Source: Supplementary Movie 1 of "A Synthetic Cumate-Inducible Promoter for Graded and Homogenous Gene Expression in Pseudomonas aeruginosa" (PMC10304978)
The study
The authors build a promoter, PQJ, meant to be controlled by the small molecule cumate through the repressor CymR, and test it in P. aeruginosa by flow cytometry and live-cell microscopy.

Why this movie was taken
To examine the promoter by microscopy in cells on a surface. Wild-type PAO1 (UJP505) carries plasmid pQFT-mNG, with mNeonGreen under PQJ. Cells grown without cumate were spotted at time 0 on LB-Lennox 1% agarose pads containing oxytetracycline, with or without 600 µM cumate, at 37°C. Blue is phase contrast (cells dark); yellow is mNeonGreen fluorescence, both false colours. Images every 5 min; clock in hours:minutes, 00:00 to 03:40 in the frames seen. Scale bar 5 µm. The caption covers both pad types; the frames seen have one panel and no pad label, so the two may play in sequence with the clock restarting.

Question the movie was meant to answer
Does reporter fluorescence change over time with or without cumate, when, and how does it compare between cells?

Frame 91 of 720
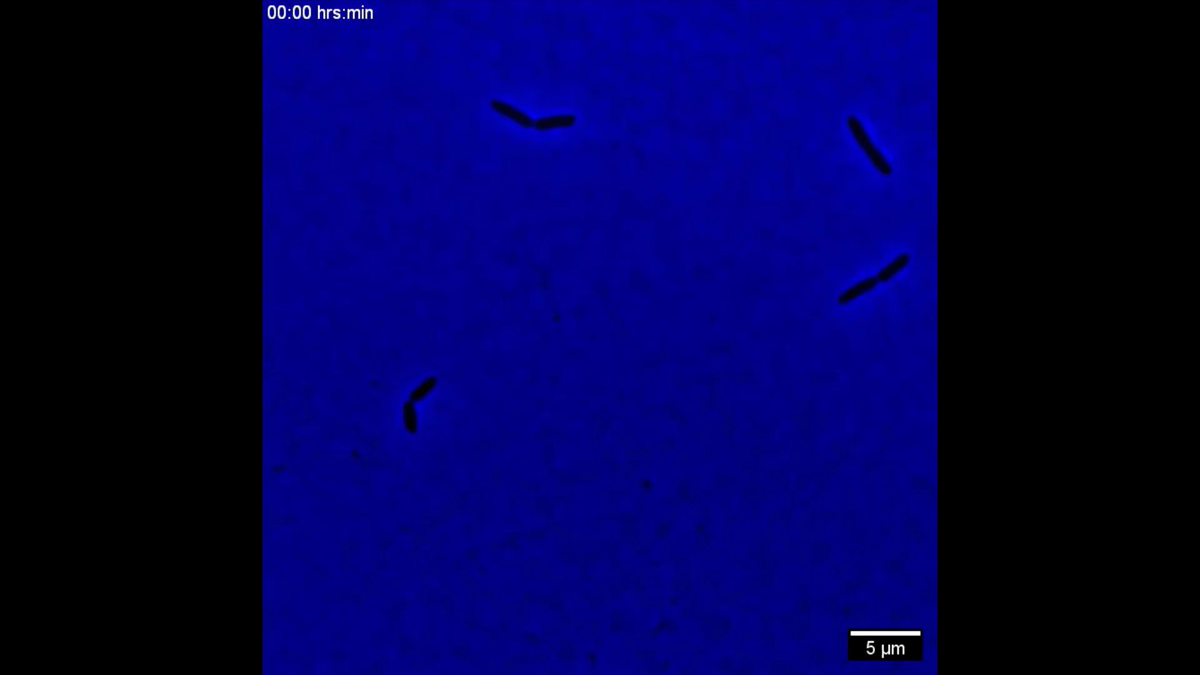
Each Pseudomonas aeruginosa cell here carries a plasmid on which the PQJ promoter controls mNeonGreen. CymR, a TetR-family repressor, should sit on operator DNA at the promoter and hinder transcription by RNA polymerase. Cumate that enters the cell binds CymR and loosens its grip on the operator, so mNeonGreen can be transcribed, translated and, after its chromophore matures, seen. Oxytetracycline in the pad selects for cells that keep the plasmid. Because this fluorescent protein is probably stable, growing cells would lose it mainly by dilution, so brightness reflects the balance between synthesis and growth. The experiment asks whether the promoter stays silent without inducer and, with cumate, how soon and how evenly individual cells switch on.

The opening card names these cells as PAO1/pQFT-mNG on a pad without cumate, so this first population is the uninduced control. At 00:00 the reporter is off at this display sensitivity: none of the cells shows mNeonGreen signal, as expected with CymR holding PQJ shut. The cells appear to come from a growing culture. Three pairs lie end to end, with the bend or narrowing at their junctions suggesting late or just completed division, and a single rod nearly 5 µm long is probably approaching division.

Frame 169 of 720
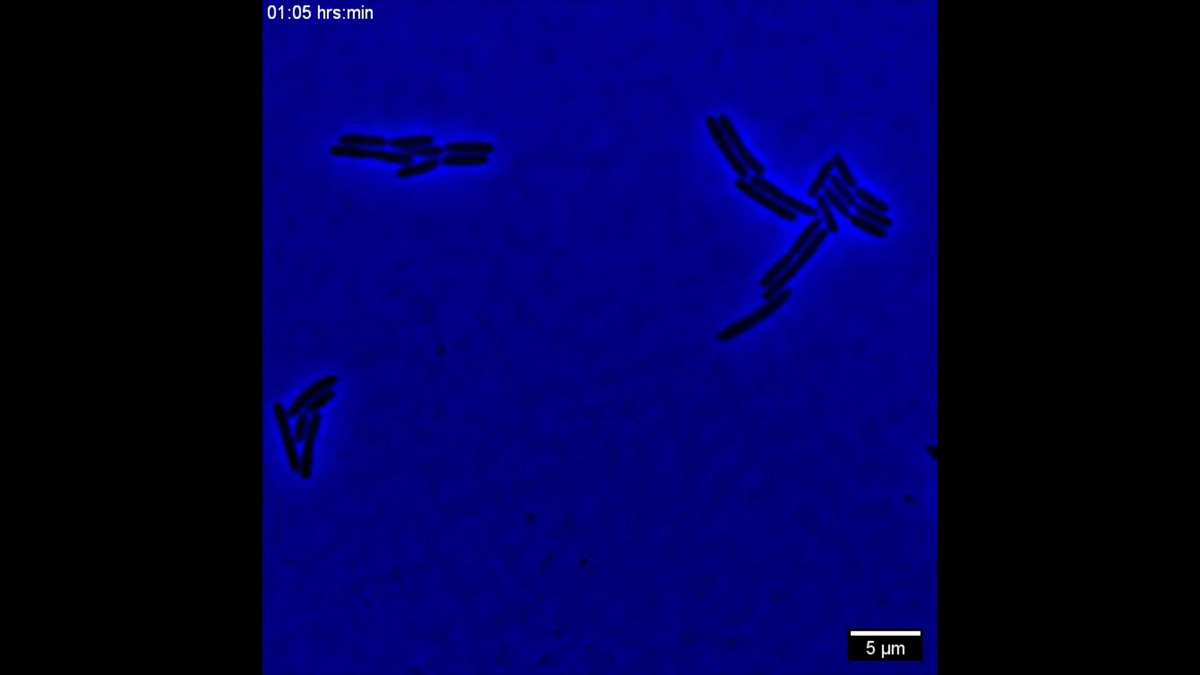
The cells are growing fast while PQJ stays silent. The end-to-end pair with two sisters at 00:00 has four cells by 00:25 and seven or eight by 01:05, and the area its cells cover doubles about every 35 minutes, so the pad supports vigorous growth and the oxytetracycline is not visibly holding these cells back. The long single rod bends at its middle, splits by 00:25 and has four descendants by 00:40, confirming it was nearing division. Newly separated sisters soon slide alongside each other, probably because elongation pushes them against the pad and each other while adhesion keeps them close. Three lineages, one brought in by a shift of the field, now touch.

No cell shows mNeonGreen after nearly two generations. mNeonGreen matures within minutes to tens of minutes, so a promoter leaking strongly should probably be visible by now. CymR is therefore holding PQJ shut on this cumate-free pad, although weak leak below the display threshold remains possible.

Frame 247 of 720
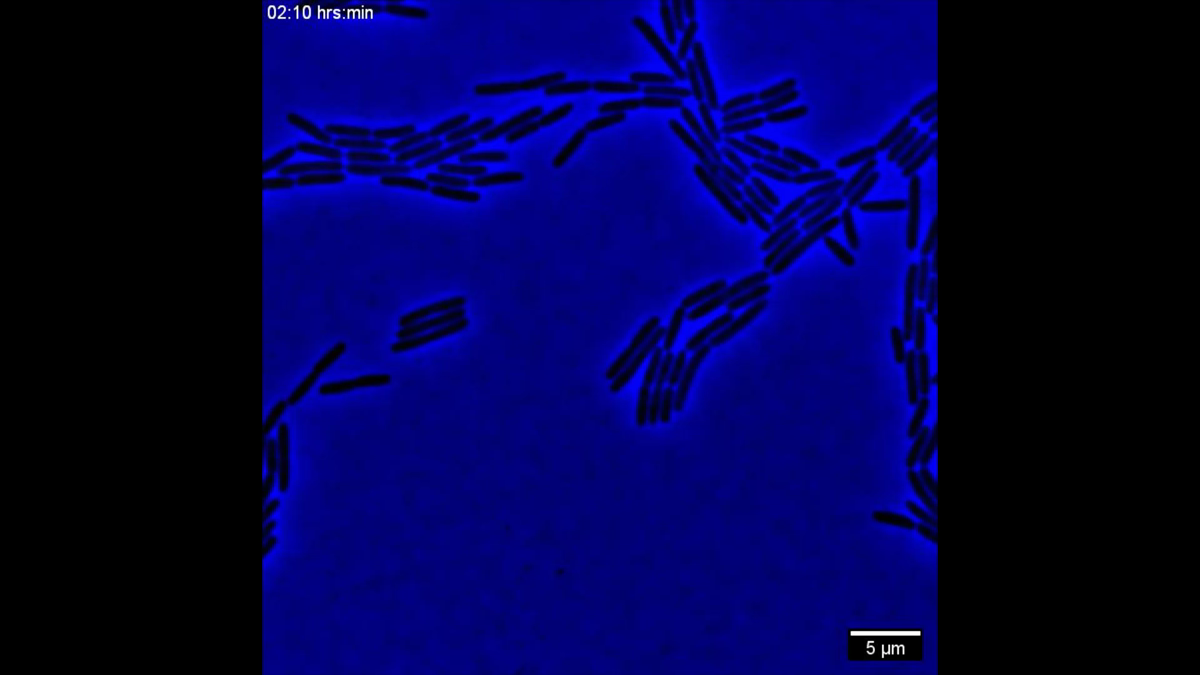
The cells keep PQJ silent while shifting from growing in place to moving actively over the surface. Growth continues at a similar pace: the isolated colony beside the touching lineages roughly doubles from seven or eight cells by about 01:35, with sisters staying packed side by side. From about 01:45 the colonies loosen. Cells stream out end to end and in rafts, a bridge joins two colonies by 02:10, and a three-cell raft lies clear of its nearest neighbours. Elongation can push touching cells but cannot carry a raft across open pad, so type IV pili are probably extending, gripping and retracting to drive twitching, which spreads P. aeruginosa beneath agarose in other work. Pili are not visible here, and liquid flow could contribute.

After nearly four generations no cell shows mNeonGreen, including the newcomers from outside the field, so CymR keeps any leak below display sensitivity in every lineage on this cumate-free pad.

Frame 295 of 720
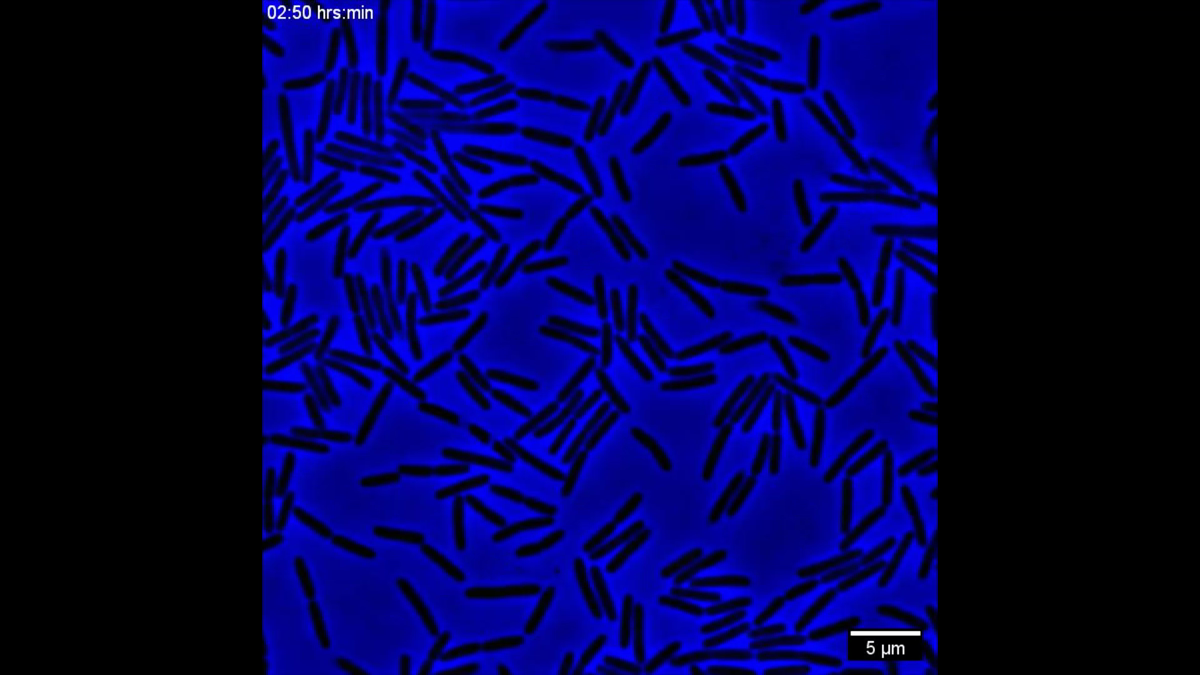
The cells have moved from streaming in rafts to dispersing and mixing across the pad, while PQJ remains silent. By 02:20 a file of cells joined end to end spans pad that was empty five minutes earlier, and by 02:30 single cells and pairs scatter through the gaps. A dense cluster at 02:40 has largely dispersed by 02:50, leaving a loose mesh of cells often touching at their poles. Elongation adds only about 0.1 µm per minute per cell, far too little for this spread. Neighbours take different directions, which weakens uniform liquid flow as the cause and strengthens pilus-driven twitching, with polar contacts probably linking cells temporarily.

The area covered by cells rises about 2.6-fold since 02:10, somewhat more than the roughly 2.2-fold that growth alone would give, so cells entering the field probably add to births. No cell, resident or newcomer, shows mNeonGreen after nearly three hours. That absence across mixed lineages further supports uniform CymR repression without cumate, with no visible rare escapees.

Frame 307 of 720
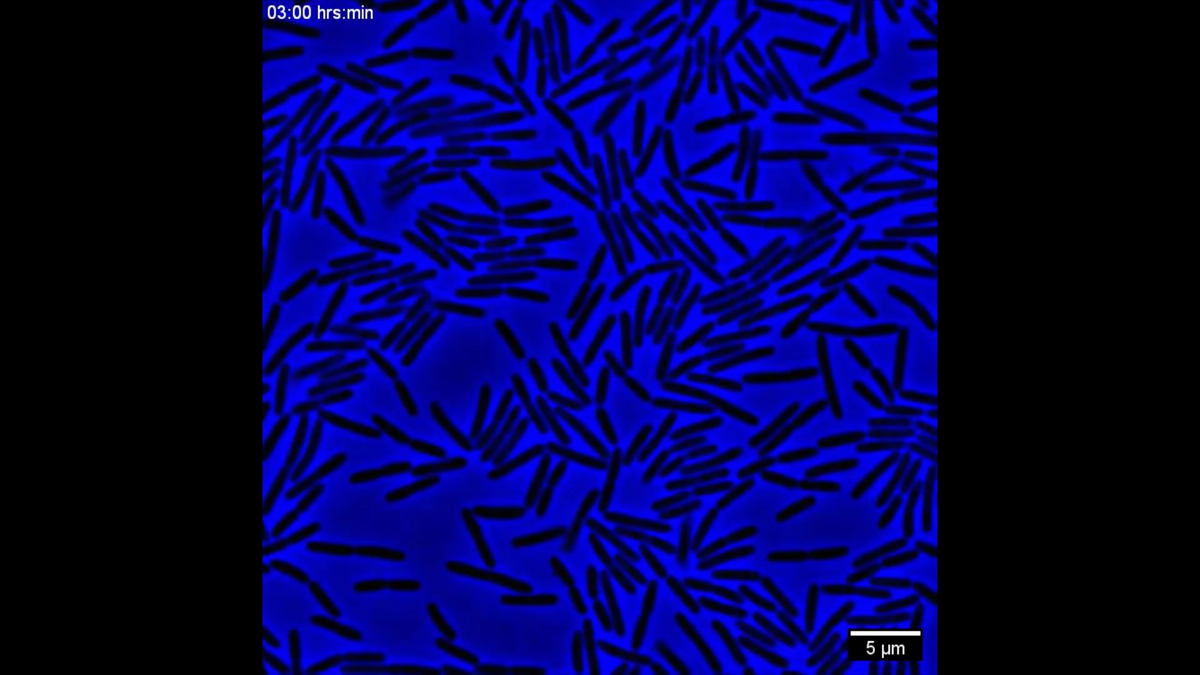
The cells are now gathering into a denser, still moving network rather than spreading further apart, and PQJ stays silent. At 02:55 a broad stream of side-by-side rods crosses pad that held only scattered cells at 02:50. By 03:00 that area is filled with small aligned rafts pointing in different directions. Over ten minutes cells cover about a quarter more of the whole field, little more than the fifth that growth would add, yet parts of it gain about 60% and others lose cells for a time. Movement, probably twitching, is therefore mainly redistributing cells rather than bringing in many more, and contact between stiff rods lines them up locally. The rafts are rebuilt too completely between images for lineages to be followed.

Many cells are constricted at the middle and most keep a normal length, so division continues despite crowding. No cell shows mNeonGreen at three hours. Crowding and contact have therefore not visibly relieved repression, as expected if CymR responds to cumate and the pad contains none.

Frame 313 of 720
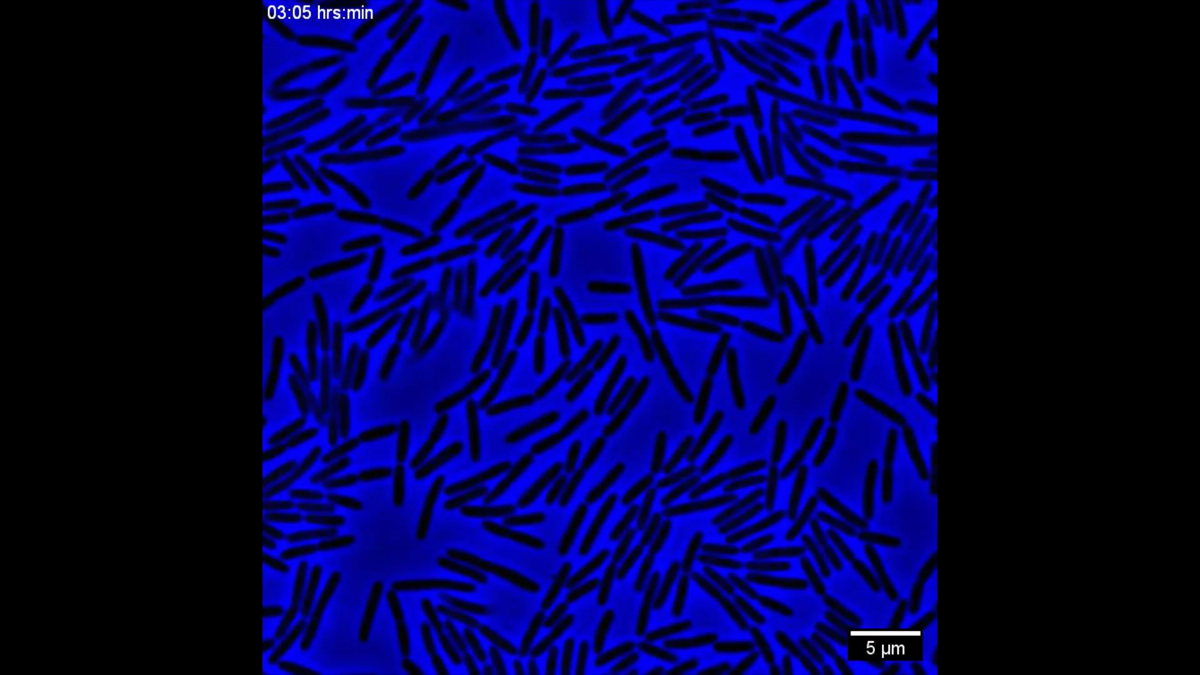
The cells keep reorganising as a twitching collective, and PQJ stays silent. Within five minutes the mixed small groups in the middle of the field give way to a broad diagonal band of rods sharing one orientation. Cells fill part of the open pad they had left below it, while new gaps open elsewhere. Steric contact probably aligns these stiff rods, and pili probably pull them along those lines.

Movement is uneven. A few rods, including an unusually long one at the field edge, seem to hold position while neighbours are replaced, which argues further against liquid flow or a shift of the field. Some clustered cells look faint and blurred, so they may be tilting or starting to overlap as space tightens, although movement during exposure could look the same.

Constricted cells show that division continues. No cell shows mNeonGreen at 03:05, so repression still appears uniform, including in the long cell.

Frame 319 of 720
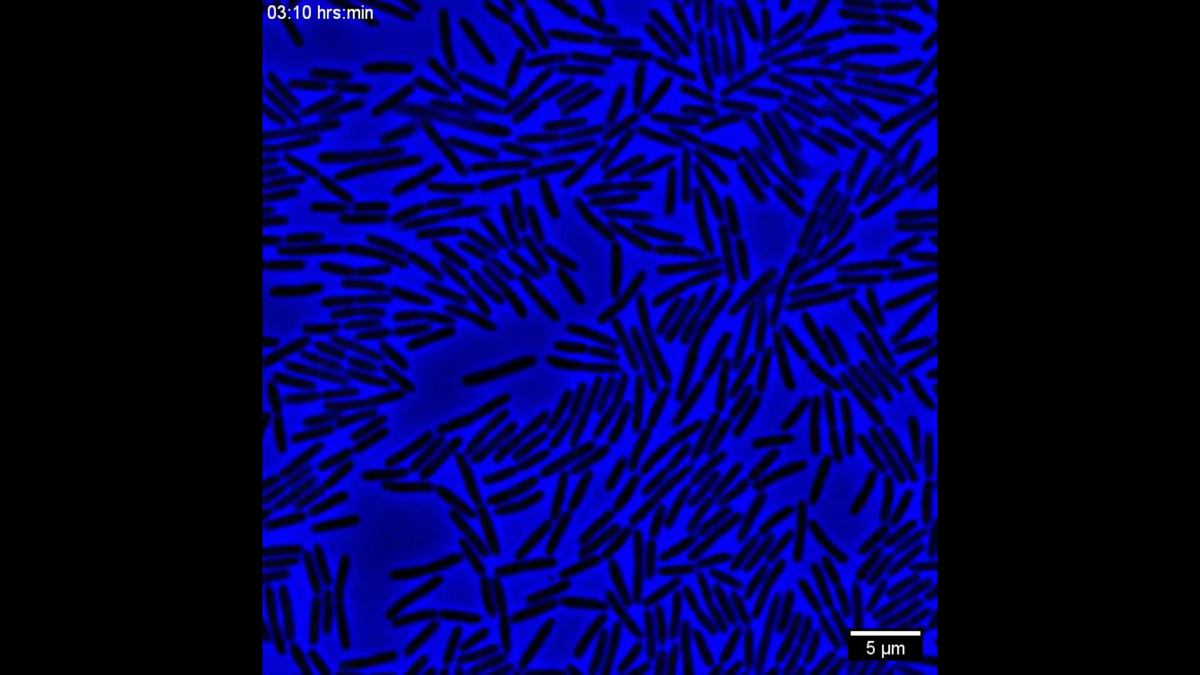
The twitching population packs more tightly while its diagonal order begins to break up, and PQJ remains silent. Rods below the middle of the field keep the slant they had at 03:05, but alignment through the middle is weaker and the rods to its left have swung nearly at right angles to the body of the field, so few individual cells can be matched across five minutes. Where alignment survives it outlasts the positions of particular cells, as expected if each arriving rod is steered by contact with its neighbours. Cells cover less than a tenth more of the field than five minutes earlier, about what growth alone would give, so no net immigration is needed.

Open pad persists beside the band and toward the lower edge, with one long rod lying alone in the upper gap. Cells probably stay together because pilus-driven movement is easier along neighbours and through the wetted tracks they leave. The faint clusters seen on the left at 03:05 have given way to sharp, flat rods, so any tilting or overlap there was brief and no lasting second layer formed.

No cell, crowded or solitary, shows mNeonGreen, so repression still holds throughout.

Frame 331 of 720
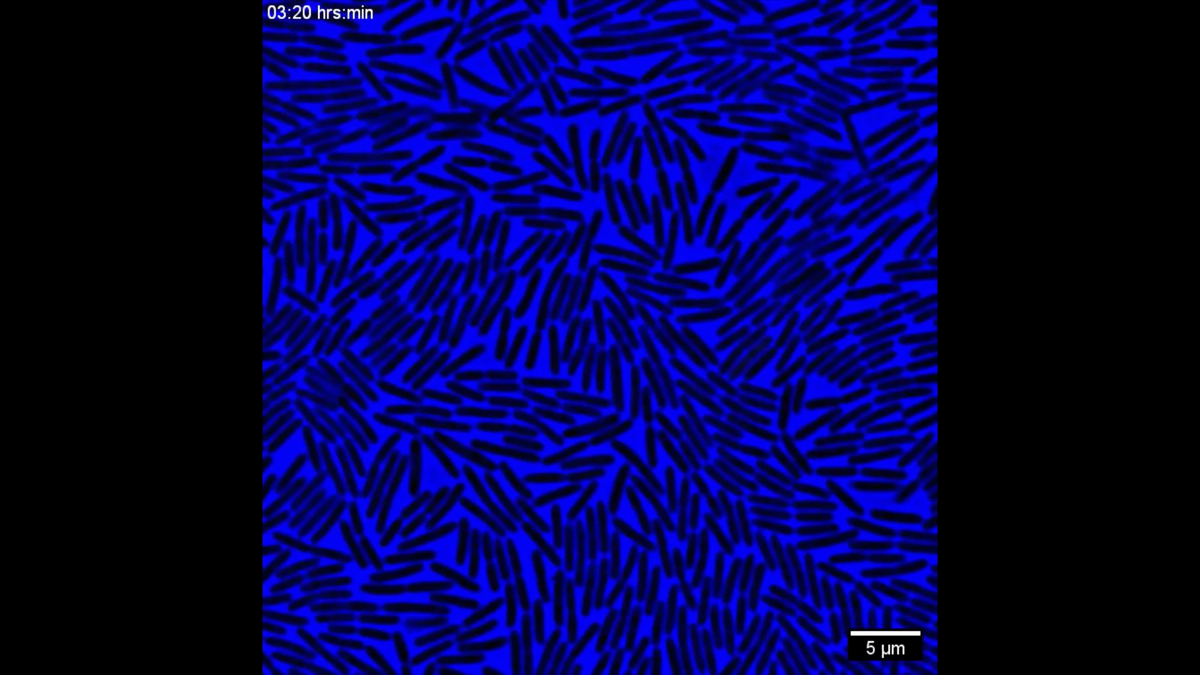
The population is closing into a nearly continuous single layer, with PQJ still silent. At 03:15 cells partly fill the lower-left gap while a new one opens above the middle. By 03:20 no large bare patch remains, only slits and small triangles between rafts. Cells cover about a fifth more of the field than ten minutes earlier, which growth alone would supply, so the gaps close mainly because twitching spreads the cells evenly as they grow.

The layer is a patchwork of small aligned domains, as expected when stiff rods pack side by side, and the remaining openings sit mostly where domains of different orientation meet. The diagonal order has now gone from the middle, where neighbouring domains share no common direction, so that alignment was temporary. Tight, faint clusters at the left and right may be cells tilting or overlapping as space runs out, though no second layer is clear.

No cell shows mNeonGreen, so near-confluence has not visibly relieved repression either.

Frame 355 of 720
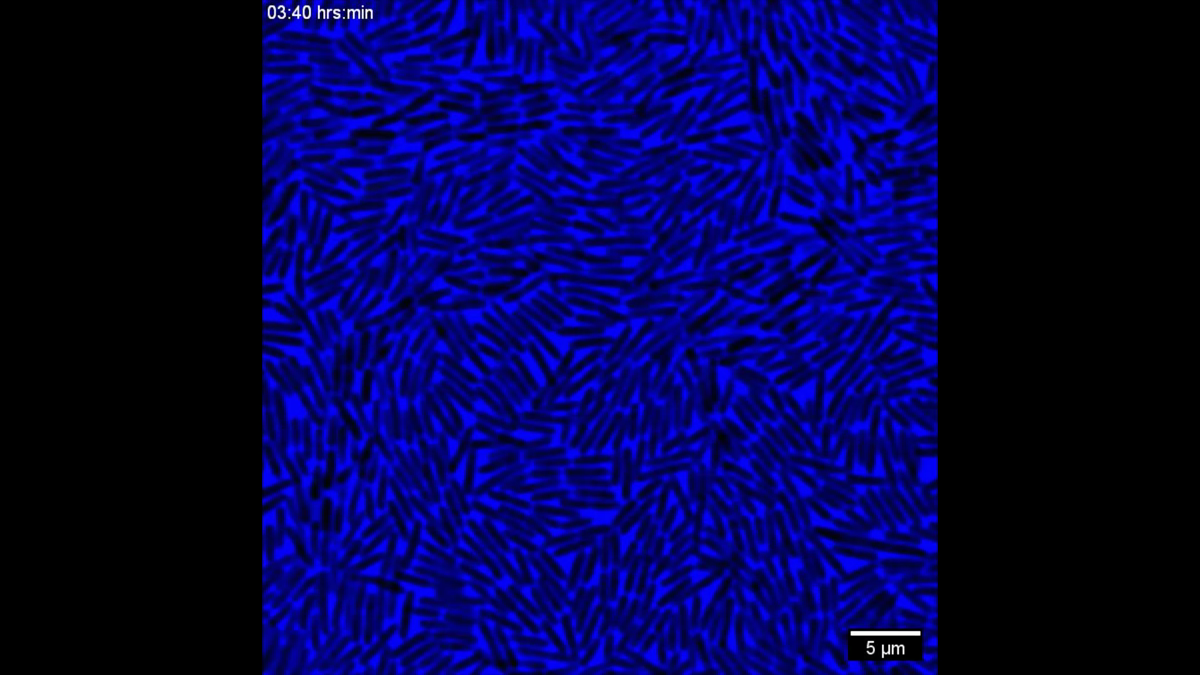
The cells complete a confluent layer and then begin to stack, with PQJ still silent. By 03:25 the bare pad has shrunk to small slits. At 03:25 a few unusually dark rods already lie across neighbours at odd angles, and many more do by 03:40, as expected where two cells overlap in the phase-contrast light path. A patchy second layer is therefore starting. Growth in a filled plane probably squeezes some cells out of it, while others may crawl over the top.

Packing has not jammed the population: aligned domains are redrawn every five minutes, and small gaps reopen by 03:35 to 03:40, so twitching probably continues. The overall paler cells probably reflect lower phase contrast in a crowded layer, not a change in the cells.

No cell shows mNeonGreen at 03:40, roughly six generations at the early growth rate. CymR repression without cumate remains the best reading, but without an induced comparison these frames cannot show that PQJ can switch on.

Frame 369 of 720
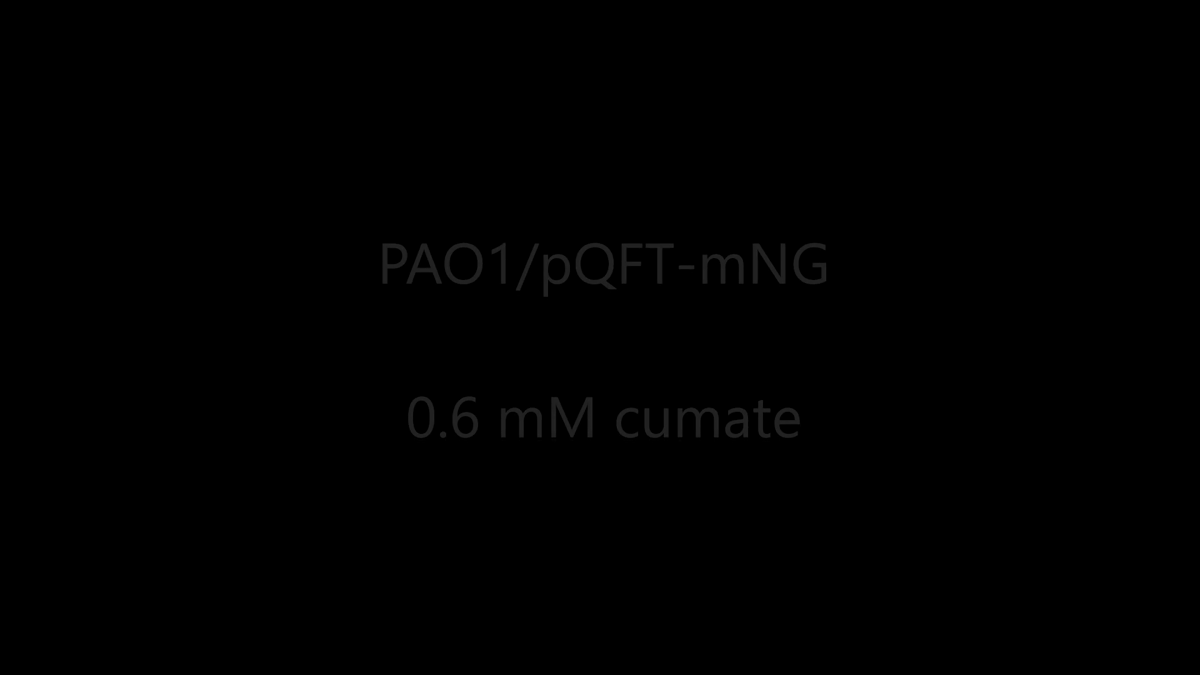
No cells are shown in this interval: the first population, the cumate-free control, ends at 03:40 with mNeonGreen still undetected, and a title card introduces the same PAO1/pQFT-mNG cells on 0.6 mM cumate, the 600 µM condition.

The next cells should begin in the same repressed state, having grown without inducer. If cumate crosses the envelope and binds CymR, PQJ should open, and mNeonGreen should appear after a lag for uptake, transcription, translation and chromophore maturation. The time to first signal will report that whole chain, not CymR release alone. Differences between cells could reflect plasmid copy number, CymR level or cumate uptake. Visible induction would show that the reporter works and, if display settings match, that the earlier darkness was repression.

